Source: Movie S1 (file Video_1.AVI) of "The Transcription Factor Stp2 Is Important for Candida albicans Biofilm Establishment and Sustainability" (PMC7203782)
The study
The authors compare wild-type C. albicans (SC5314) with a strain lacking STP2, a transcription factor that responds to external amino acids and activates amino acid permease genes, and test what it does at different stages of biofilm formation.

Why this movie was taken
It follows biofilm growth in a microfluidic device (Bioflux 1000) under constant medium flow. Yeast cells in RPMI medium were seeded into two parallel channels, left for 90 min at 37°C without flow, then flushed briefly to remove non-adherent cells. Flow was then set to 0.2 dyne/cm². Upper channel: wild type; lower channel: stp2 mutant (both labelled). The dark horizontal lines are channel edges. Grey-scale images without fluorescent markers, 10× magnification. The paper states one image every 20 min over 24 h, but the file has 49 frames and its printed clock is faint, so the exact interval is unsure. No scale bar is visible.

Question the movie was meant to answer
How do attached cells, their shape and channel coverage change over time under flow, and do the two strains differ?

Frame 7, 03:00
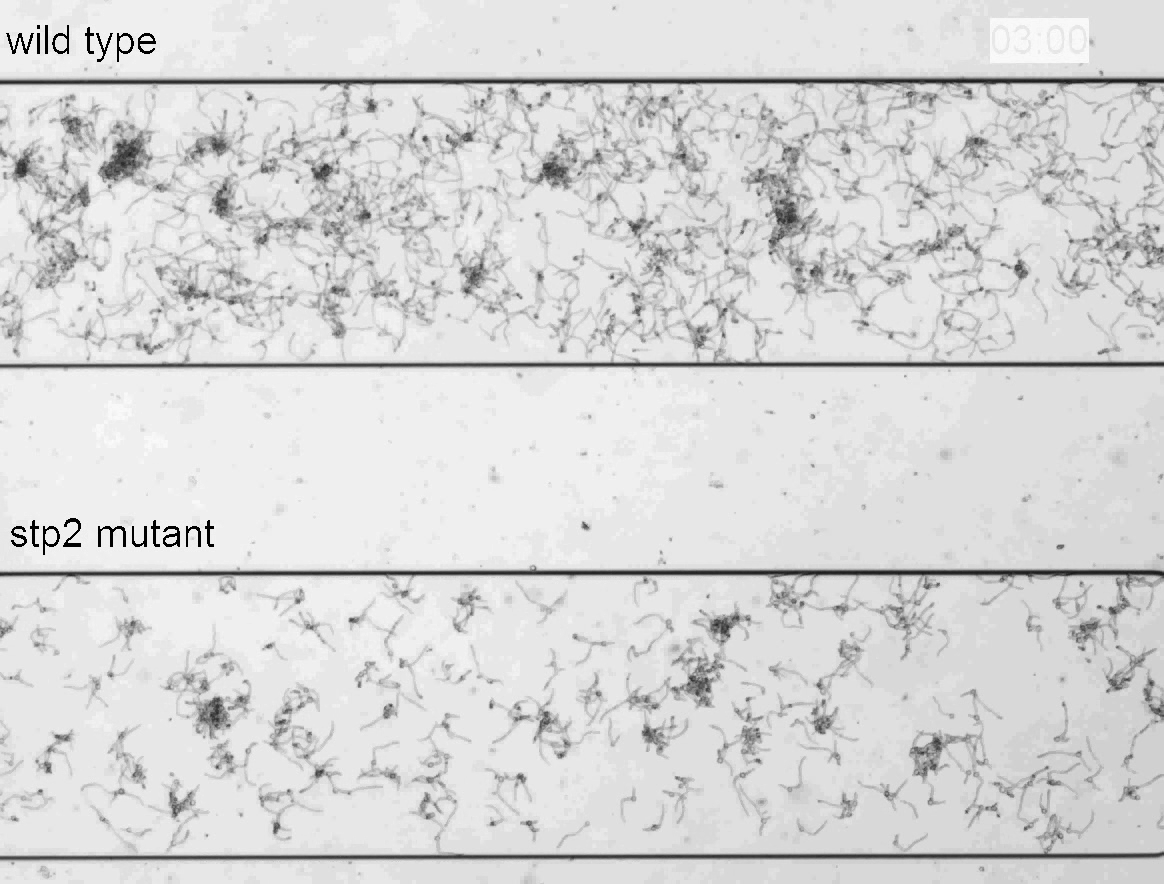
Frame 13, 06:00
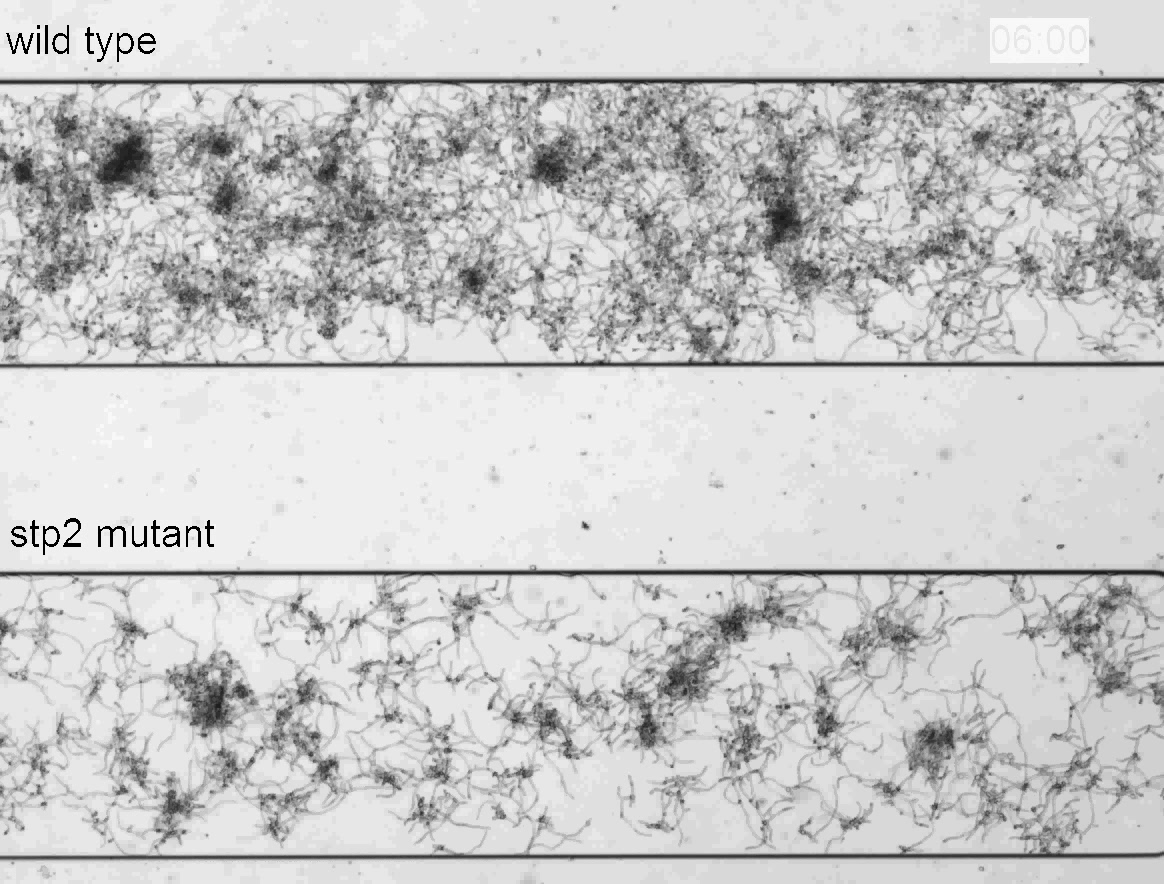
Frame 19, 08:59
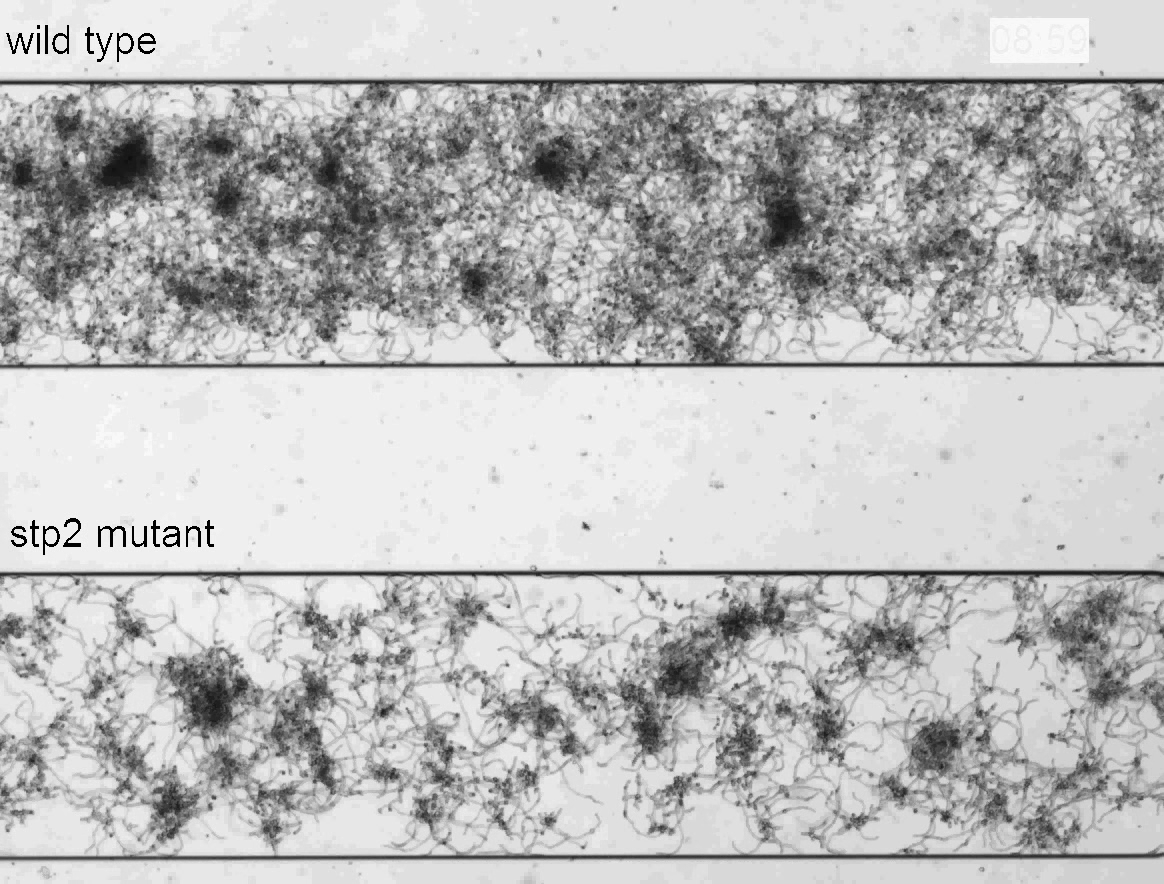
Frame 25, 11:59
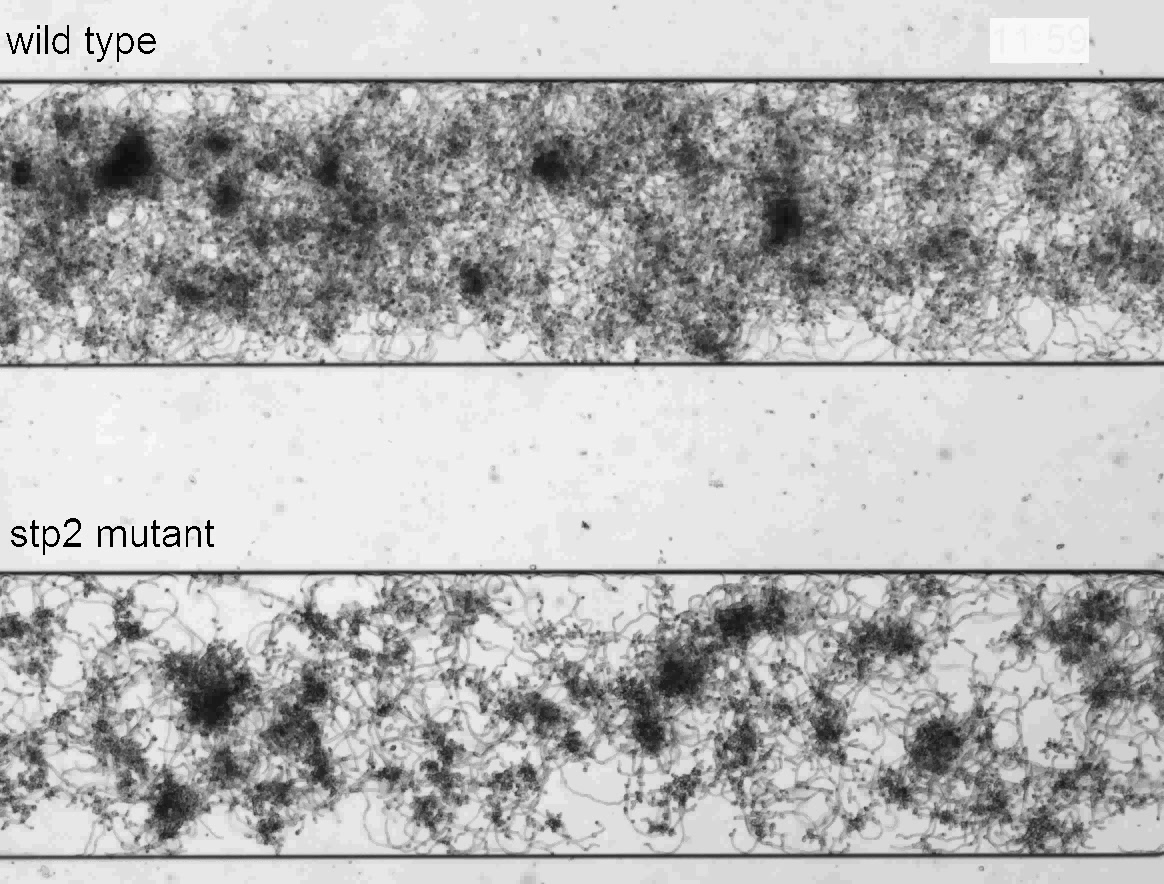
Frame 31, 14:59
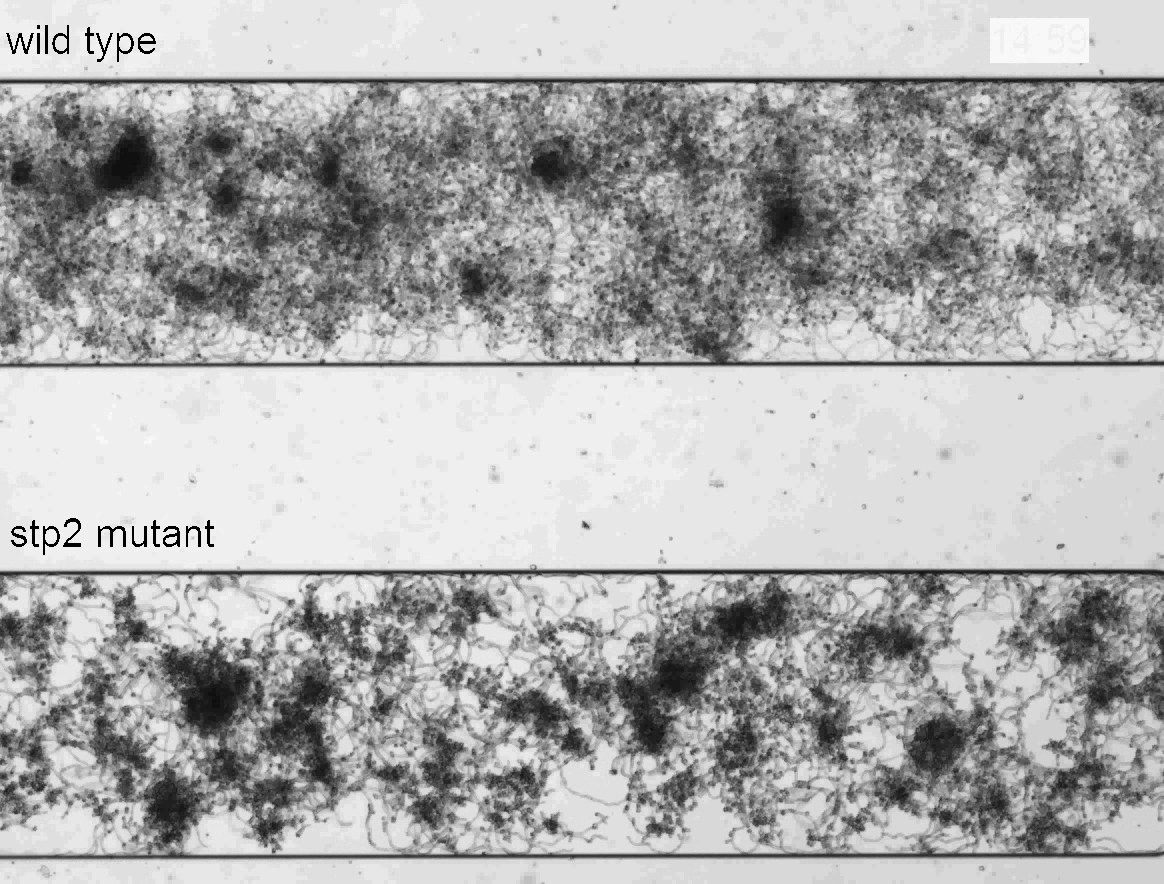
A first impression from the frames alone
Wild-type biofilm growth stops within about an hour, and the stop sweeps along the channel. Seen: wild-type light-blocking biomass rises steadily to about 9.5-10 h, then levels off. Different stretches of the channel stop in sequence, over about 40 min. The mutant channel in the same images keeps growing, so a shared failure of temperature or focus is unlikely. Inference: crowding should slow each patch by its own density, whereas an ordered sweep suggests something carried by the medium, such as a nutrient or oxygen used up, waste, a secreted signal, or flow lost as the biofilm narrows the channel. The areas that stop first are also thinner, so position and local thickness are confounded.

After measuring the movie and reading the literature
Fungal biofilms stop growing in an ordered sweep
In both of the two flow channels filmed, a Candida biofilm grows steadily and then almost stops, earlier on the right of the picture than on the left and in thin and thick patches alike; running short of something carried by the medium would explain this but was not tested.

What cannot be tested comes first. The movie does not reveal which way the medium flows, or whether it keeps flowing, and no solute was measured. The cause below is therefore inference, from two channels in one movie.

A biofilm might be expected to level off gently as it fills its channel. This one does not. The wild type grows almost linearly until about 10 h, then loses about nine tenths of its rate within some 90 min. Sparse patches of separate hyphae slow at the same time as dense ones, and the empty strip between channels stays equally bright, so saturation and lamp are poor explanations.

The stop is ordered. In wild type the right edge stops at about 9.6 h and the left at about 10.2 h, across both halves and all five rows. The first reader worried that the right is thinner. Comparing tiles of matched thickness, the left one stops later in 31 of 39 pairs. The mutant, thought to keep growing, nearly stops too, at 13.4 h on the right and 15.0 h on the left, with no thickness trend and 31 of 40 matched pairs in the same direction. A smooth random trend is unlikely in each (p about 0.01 by the strictest test).

One result cuts against a simple sweep. The mutant's order lies only in its right half; its left half stops together, within one frame. That looks like a second event, perhaps sudden loss of flow.

The strains stop 5 h apart at similar average opacity, which hints at a limit set by total biomass, although coverage differs. My preferred reading is that demand overtakes supply: downstream cells run short first and the starved zone extends upstream. It needs right to be downstream. A fixed left-right temperature gradient could also tilt both channels.

The paper plots the break. My values reproduce Fig 7A, where three strains show a corner that the smooth fit misses. Its text mentions a delayed plateau; averaging whole chambers hides the order, and the replicate panel does not show stop times. Arrest set by position through consumption is known in yeast monolayers, and nutrient gradients under flow in bacteria. What remains new is the ordered near-stop in a flowing Candida biofilm. If supply is the cause, plateau heights here may partly describe the device. Reversing the flow, or doubling it, would decide.

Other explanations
1. Sudden clogging or flow loss in each channel (25%). For: the mutant's left half stops within one frame without order; also fits a biomass threshold. Against: no lasting shift of hyphae at either stop (weak, as that test showed no flow signal at any time); does not by itself give the wild-type order.
2. Medium well running dry, pump or temperature event (8%). Against: stops 5 h apart, and after lamp correction wild type shows no break when the mutant stops (0.0024 -> 0.0019 at frames 31-32). Separate wells emptying at different times are not excluded.
3. Secreted signal or waste (7%): would also act downstream first; not separable here.
4. Local crowding as cause of the abrupt stop (3%). Against: matched pairs and sparse tiles. For: denser tiles stop slightly earlier and dense classes slow before the break, so it may contribute.
5. Optical artefact (2%). Against: stable gap, per-frame per-column correction, stop visible in sparse areas.
A fixed left-right gradient, for example in temperature, could tilt both channels alike and is not excluded as the source of the order; two channels sharing one direction is weak evidence (chance 1 in 2).

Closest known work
Nearest: PMC6624017 (opened at passages): yeast monolayers in a microfluidic device; glucose gradient, division near the source, growth arrest further in, boundary sharp over about 100 micrometres. Same: arrest set by position through consumption. Differs: another yeast (the device paper measures hexose transporters), dead-end chambers, stable gradient. Left as new: a near-stop that shifts along a flowing C. albicans biofilm over 0.5-2 h, with cause untested.
PMC13059767 (opened at passages): bacteria in slow flow deplete nutrients and form spatial gradients. Same: flow-limited supply. Differs: bacteria, scarce nutrients, no abrupt biofilm stop in the passages.
PMC8265656 (opened at passages): C. albicans with Pseudomonas under flow; suggests dense biofilm may block flow and make oxygen or products patchy. No sweep in the passages.
PMC5715965 (opened at passages): C. albicans flow cell with division and hyphal growth beyond 30 h; contrasts with the stop here.
PMC6707306 (opened at passages): C. albicans attachment and detachment; no stop in the passages.
PMC5434154 (opened at passages): Listeria in BioFlux with diluted medium; no stop along the channel in the passages.

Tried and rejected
Flow direction and flow loss from displacement of hyphae: no consistent shift, so neither can be stated. Flow direction from asymmetry of new outgrowth: wild type favours the right in frames 2-6 (0.34-0.46), not sustained, mutant weakly opposite; unreliable. Local density as the cause: rejected for the order. Lamp, saturation, frame repeats: rejected. Chance smooth trend: unlikely. The mutant as a still-growing control: holds only until about 13.5-15 h. A continuous sweep across the whole mutant channel: rejected, its left half stops together. Ordered late decline in wild type: peak frames 45 (left) to 40 (right), but peaks are flat, so not claimed. A paper by Weise 2020 on the analysis was not found.

